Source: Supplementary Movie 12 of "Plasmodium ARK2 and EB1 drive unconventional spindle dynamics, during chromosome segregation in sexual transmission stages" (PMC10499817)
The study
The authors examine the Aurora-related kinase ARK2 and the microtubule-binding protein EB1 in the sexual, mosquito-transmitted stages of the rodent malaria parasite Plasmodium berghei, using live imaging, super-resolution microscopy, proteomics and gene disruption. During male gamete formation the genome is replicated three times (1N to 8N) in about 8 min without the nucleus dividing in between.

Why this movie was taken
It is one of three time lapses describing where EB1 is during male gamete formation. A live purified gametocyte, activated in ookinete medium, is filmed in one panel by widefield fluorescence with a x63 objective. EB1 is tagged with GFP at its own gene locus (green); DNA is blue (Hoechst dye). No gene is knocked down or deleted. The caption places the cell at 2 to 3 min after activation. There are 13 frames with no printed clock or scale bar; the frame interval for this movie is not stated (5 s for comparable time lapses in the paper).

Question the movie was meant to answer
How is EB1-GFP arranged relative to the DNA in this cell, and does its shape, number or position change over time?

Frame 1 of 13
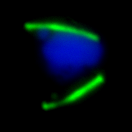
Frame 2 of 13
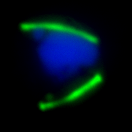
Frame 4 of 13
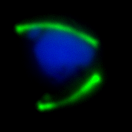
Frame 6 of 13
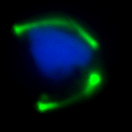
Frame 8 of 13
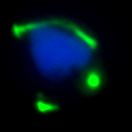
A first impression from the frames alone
Two spindles in one nucleus seem to lose their midzones in different ways. Frames: in the bundle across the gap, the bright segment beside the DNA shortens step by step from its inner end (frames 1 to 7) and ends as a rounded focus. In the curved bundle, the inner end of the rod is already sharp by frames 6 to 7, and the rod and opposite shaft keep nearly that length to frame 13 after the middle is lost. Inference: one half-spindle may shorten continuously from its inner ends, while the other spindle may lose only a weak central segment between stabilised halves. The difference could reflect kinetochore load, local kinase activity or spindle age. Tilt of the first half-spindle is the main alternative.

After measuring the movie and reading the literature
Two spindles split, their ends look different
In one malaria-parasite cell, two spindles in the same nucleus both lose EB1 from their middles and keep it at their poles; one pole ends as a round dot and another as a rod, but dot and rod also occur at the two ends of a single spindle in another cell, and a flat movie cannot tell a short half-spindle from a tilted one.

What cannot be tested here comes first: this is one 2D plane of one cell, with no kinetochore, kinase or tubulin marker, so neither true half-spindle length nor any cause can be tested.

In a male gametocyte several spindles form in one undivided nucleus. Two EB1 bundles split into four ends. The first reader proposed two modes of midzone loss: one half shortening continuously to a focus, the other spindle losing only a weak middle between stable rods.

The visible contrast is real at two of four ends. The right segment of the gap bundle shortens from 45 to 14 pixels in frames 1-8 and rounds up. The right rod of the curved bundle stays at 24-29 pixels in frames 5-13. One measurement favours the first reader: after separation, mean half length is 1.43-1.52 times greater in the curved bundle, while sisters within a bundle differ 1.02-1.29-fold.

The two-modes reading still fails as stated. In both bundles (2 of 2) the middle dims progressively; the middle of the curved bundle begins as its brightest part. In the gap bundle the left half grows and gains signal while the right shortens. The left shaft of the curved bundle is not stable: it falls from 24 to 21 pixels.

Different ends do not require different spindles. In Movie 11, with one spindle, the right half rounds up (aspect 4.4 to 1.4) while the left stays elongated, though lengths differ only 1.08-1.34-fold. In Movie 2, sisters of one of two spindles differ 1.8-3.0-fold. Movie 5 shows no such contrast. The only other opened movie of two spindles splitting, Movie 2, does not clearly show a between-spindle difference.

Tilt remains open. A tilted 2.2 um rod and a short in-plane rod give nearly the same blob in a toy model. Tilt alone does not predict the sister's gain in signal. I no longer rely on the right half losing signal, because that depends on how bright the clipped pixels were.

The source paper shows this cell in Supplementary Fig. 8E and comparable ARK2 cells in Supplementary Figs 2 and 4, and calls these cycles often asynchronous in one nucleus. The NDC80 study reports that bridge halves become shorter rods that contract to foci, non-synchronously. Rod and focus are therefore known successive stages.

Verdict: the observation is partly right, the interpretation is not supported, and the finding is mostly ordinary. What is left is a 1.5-fold projected length difference between two spindles in one cell, which needs 3D volumes in many nuclei.

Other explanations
1. Tilt or defocus makes the focus round. FOR: focus 11-13 px wide, rod 7-8 px; a toy model of a 2.2 um rod tilted 60-90 degrees gives 11-15 x 10-11 px. But a 0.3-1.0 um in-plane rod of equal signal gives 12-16 x 9.5-11 px, so shape cannot decide (assumed blur, uncalibrated). AGAINST tilt alone: the sister half gains signal and the midzone dims; the apparent loss from the right half does not count firmly, because of clipping. Sole cause 0.15; contributor to final roundness 0.5.
2. Two real modes of midzone loss, one per spindle. FOR: between-spindle length ratio 1.43-1.52 in 1 cell. AGAINST: both middles dim progressively; focus and rod occur within one spindle in Movie 11; not seen in the one other comparable pair (Movie 2). Proposed causes untested. 0.1.
3. Sister halves contract at different rates whatever their spindle. FOR: Movies 11 and 2. AGAINST: in the main cell sister lengths are nearly equal (1.02-1.29). Overlaps with the best explanation and with tilt; 0.25.
4. Display scaling, clipping or drift. Moves lengths by a few px and compromises the focus signal; cannot make 45 to 14 px. Under 0.05 for the main change.

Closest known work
Nearest opened: PMC7340582 (NDC80-GFP, passages). Bridge halves become 'two shorter linear rods that then contracted to two clear single foci', repeated 'non-synchronously'. Same: rod and focus are successive stages of each half; events in a nucleus are out of step. Differs: kinetochore protein, no paired half lengths. What is left: only that, in one EB1 cell, projected half lengths differ about 1.5-fold between two spindles splitting nearly together.
PMC7591757 (kinesin-5-GFP, passages): same bridge, shorter rods, foci.
PMC10499817 (source, passages): asynchronous extension and collapse in one nucleus.
PMC10199041 (EB1 on lattice, passages): EB1 binds full-length hemispindle microtubules; no paired live half lengths in passages read.
PMC10470552, PMC11414920: search listing only, not opened.

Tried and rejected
Kymograph path failed for the lower bundle at frame 12, ignored; automatic left/right split unstable in early upper-bundle frames. Contour-sharpness test of defocus inconclusive, with some contours mislabelled as background. Tilt model cannot separate tilted long from short rods. Right-half signal loss, used in my first draft as evidence against tilt (right/left 3.28 to 1.16), is withdrawn as firm evidence after the clipping control. My first-draft statement that within-spindle differences equal between-spindle ones is narrowed: true for aspect ratio, not for length in this cell. Absolute intensity over time rejected because display level varies.

